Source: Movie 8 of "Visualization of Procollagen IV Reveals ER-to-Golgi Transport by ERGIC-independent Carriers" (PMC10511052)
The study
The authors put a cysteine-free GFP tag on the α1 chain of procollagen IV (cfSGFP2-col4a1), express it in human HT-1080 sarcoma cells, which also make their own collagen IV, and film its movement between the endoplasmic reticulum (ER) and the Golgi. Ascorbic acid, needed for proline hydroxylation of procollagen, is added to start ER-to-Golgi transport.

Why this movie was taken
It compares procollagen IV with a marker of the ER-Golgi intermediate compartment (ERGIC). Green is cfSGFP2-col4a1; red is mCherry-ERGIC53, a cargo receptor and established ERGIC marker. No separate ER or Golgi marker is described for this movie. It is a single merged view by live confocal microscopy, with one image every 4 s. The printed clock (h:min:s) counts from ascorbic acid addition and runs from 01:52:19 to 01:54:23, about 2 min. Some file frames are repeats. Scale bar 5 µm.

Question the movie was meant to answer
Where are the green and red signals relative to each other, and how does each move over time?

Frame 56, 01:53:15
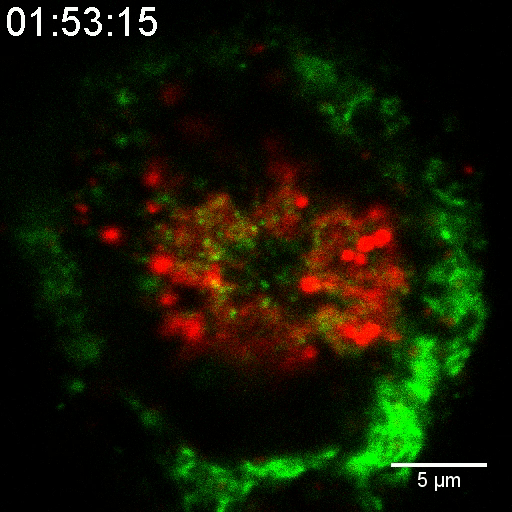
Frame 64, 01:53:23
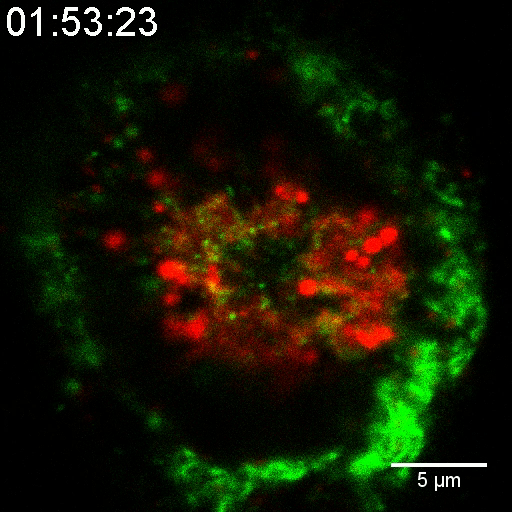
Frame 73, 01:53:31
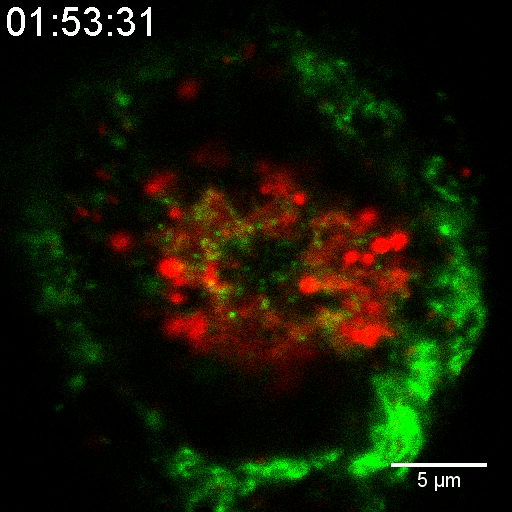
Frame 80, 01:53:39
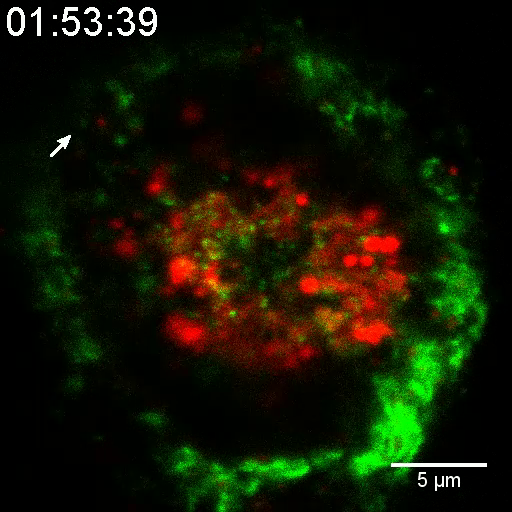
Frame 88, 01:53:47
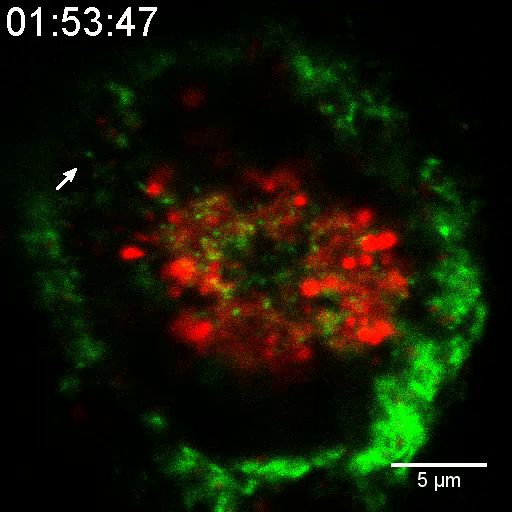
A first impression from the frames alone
A large ERGIC53 body moves into the pool, does not return, and seems to gain procollagen IV signal. Seen: two neighbouring ERGIC53 membranes become one broad body around 01:53:23. It shifts inward by roughly 1 µm by about 01:53:39 and stays there to the end, unlike the small puncta that reverse. From about 01:53:35 it has a mottled mixed-signal tint, while equally bright ERGIC53 bodies near the dense flank and the lower one on the same side stay purely ERGIC53. That difference argues against simple mCherry bleed-through. Inference: an ERGIC element may have docked at the Golgi-side membranes and now share or receive procollagen. This would qualify the earlier reading that moving ERGIC53 bodies never carry clear procollagen. Out-of-focus procollagen above or below the body could give the same tint.

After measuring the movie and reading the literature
Red body slides over green already there
In the one cell filmed, a single bright ERGIC body moves about one micrometre inward and turns orange, but the procollagen signal was already at that spot before it arrived, so the colour is explained by overlap and does not show that cargo was taken up.

Does a large ERGIC53 body at the edge of the central pool pick up procollagen IV when it moves inward? This is one body in one cell, and no z-stack, Golgi marker or bleed-through control exists to test docking directly.

The movement is real. After removing repeated frames, the tracked red body shifts about 1 um inward between 01:53:15 and 01:53:39 and does not return to its start, though it wanders by 0.2-0.4 um. Pool drift does not explain it. The merger is not established: the body and a smaller neighbour had already touched and separated earlier, and red is saturated.

The tint is also real: green inside the moving outline rises from roughly 9-16 to 45-51 grey levels. But the body did not gain it. The place where it settles carried 48.0 +/- 3.5 levels before it came and 48.6 +/- 4.4 after (15 and 13 images, p = 0.96), while red there rose by about three quarters. A green map averaged before the move predicts the green in the body on its way in: 28.6 seen against 29.6 expected at frame 73, 45.2 against 45.1 at 80, 48.3 against 48.3 at 104. In the pictures, green grains sit there in advance and the red outline slides onto them, the leading side turning orange first.

Bleed-through is unlikely, since saturated red bodies elsewhere read only 6-8 in green. That does not leave transfer as the alternative: the 'pure red' bodies lie where there is less green around, and a central body is as green as this one.

Some measurements went the other way. Late in the movie green shows a raw excess of 10.5 levels, the body stands out more from its ring than the earlier map predicts in the last three images, and the green texture moves with it in 5 of 6 late lag-3 pairs. But surrounding green shifts as well; correcting for that brings the excess to -1.1, typical of other pool positions, and at frames 100-104 the body moved while the green stayed. Attachment to nearby membranes remains possible and untested; a cargo gain under about 12 levels would be missed.

The alpha1AT movie shows what a loaded carrier looks like: green 176-206 against 29-58 around it, in one arrowed carrier. The source paper does not discuss this body; its Fig. 4A follows another, small vesicle. Its conclusion that procollagen IV carriers stay separate from ERGIC53 until the Golgi is not challenged.

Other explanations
1. Docking followed by cargo transfer (first reader's inference), about 3%. For: the body stays; some late co-movement. Against: no green gain on arrival (p = 0.96), none late after local-drift correction. A gain below about 12 grey levels (null 95th percentile 12.8, about a quarter of the signal) would be missed.
2. Joined or tethered to procollagen-bearing membranes without cargo gain: about 20%, and compatible with the overlap account of the tint. For: it remains, and green moves with it in 5 of 6 late lag-3 pairs. Against: from frame 100 to 104 the body moves 5 px and the green stays (r 0.29 co-moving, 0.82 static). No Golgi marker; untested.
3. mCherry bleed-through, <2% as the cause. Saturated red bodies read as low as 6-8 in green, and this body read 9-16 before moving.
4. Drift, focus or compression, <3%. Pool drift <=0.6 px; annulus green steady at 33-37.
The 'pure red' bodies are not a clean contrast: mean green in body (surround) is 21.5 (26.4) upper right, 10.3 (17.2) lower left, 30.6 (35.1) lower right, 39.9 (37.3) centre. The tint ranks with local green over these 4 groups, but the pooled correlation is weak (0.26; that pool includes the arrows and scale bar).

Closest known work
Nearest: PMC10511052 (opened), the same movie; procollagen IV carriers mostly lack ERGIC53 until the Golgi. It does not discuss large ERGIC53 bodies gaining cargo. What is left as new: nothing established, only an untested possible late attachment of one body.
PMC11930776 (opened at its ERGIC53 passages): procollagen X carriers contain ERGIC53 and RAB1B; it states that procollagen III does too and IV does not. Different collagen, and carriers labelled while moving.
PMC4709264 (abstract only): TANGO1 recruits ERGIC membranes to procollagen VII patches at the ER, not the Golgi side.
PMC4054776 (abstract only): SLY1/STX18 in procollagen VII export; no matching observation.
PMC10950332 (abstract only): mobile yeast ERGIC structures approach ER exit sites.

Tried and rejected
Green in the tracked body alone (about a 4-fold rise) as evidence of gain: rejected once the fixed destination and earlier map were measured. Late excess of +10.5: rejected after local-drift correction (-1.1; that shift for frame 124 hit the search limit, the other two gave +0.7 and +3.4). Late co-movement as proof of attachment: not accepted, surrounding green moves too and frames 100-104 speak against it. Body above its ring in green: the same before arrival. Patch-shift search: for large moves the red control hit the 9-px limit and failed, so only displacements under 6-7 px are used. Positive control, Movie 7, 1 arrowed alpha1AT/ERGIC53 carrier: green 185 against ring 29 at 06:45, 206/43 at 06:48, 176/58 at 06:54; most other red bodies there show little (median difference 0.5-8).

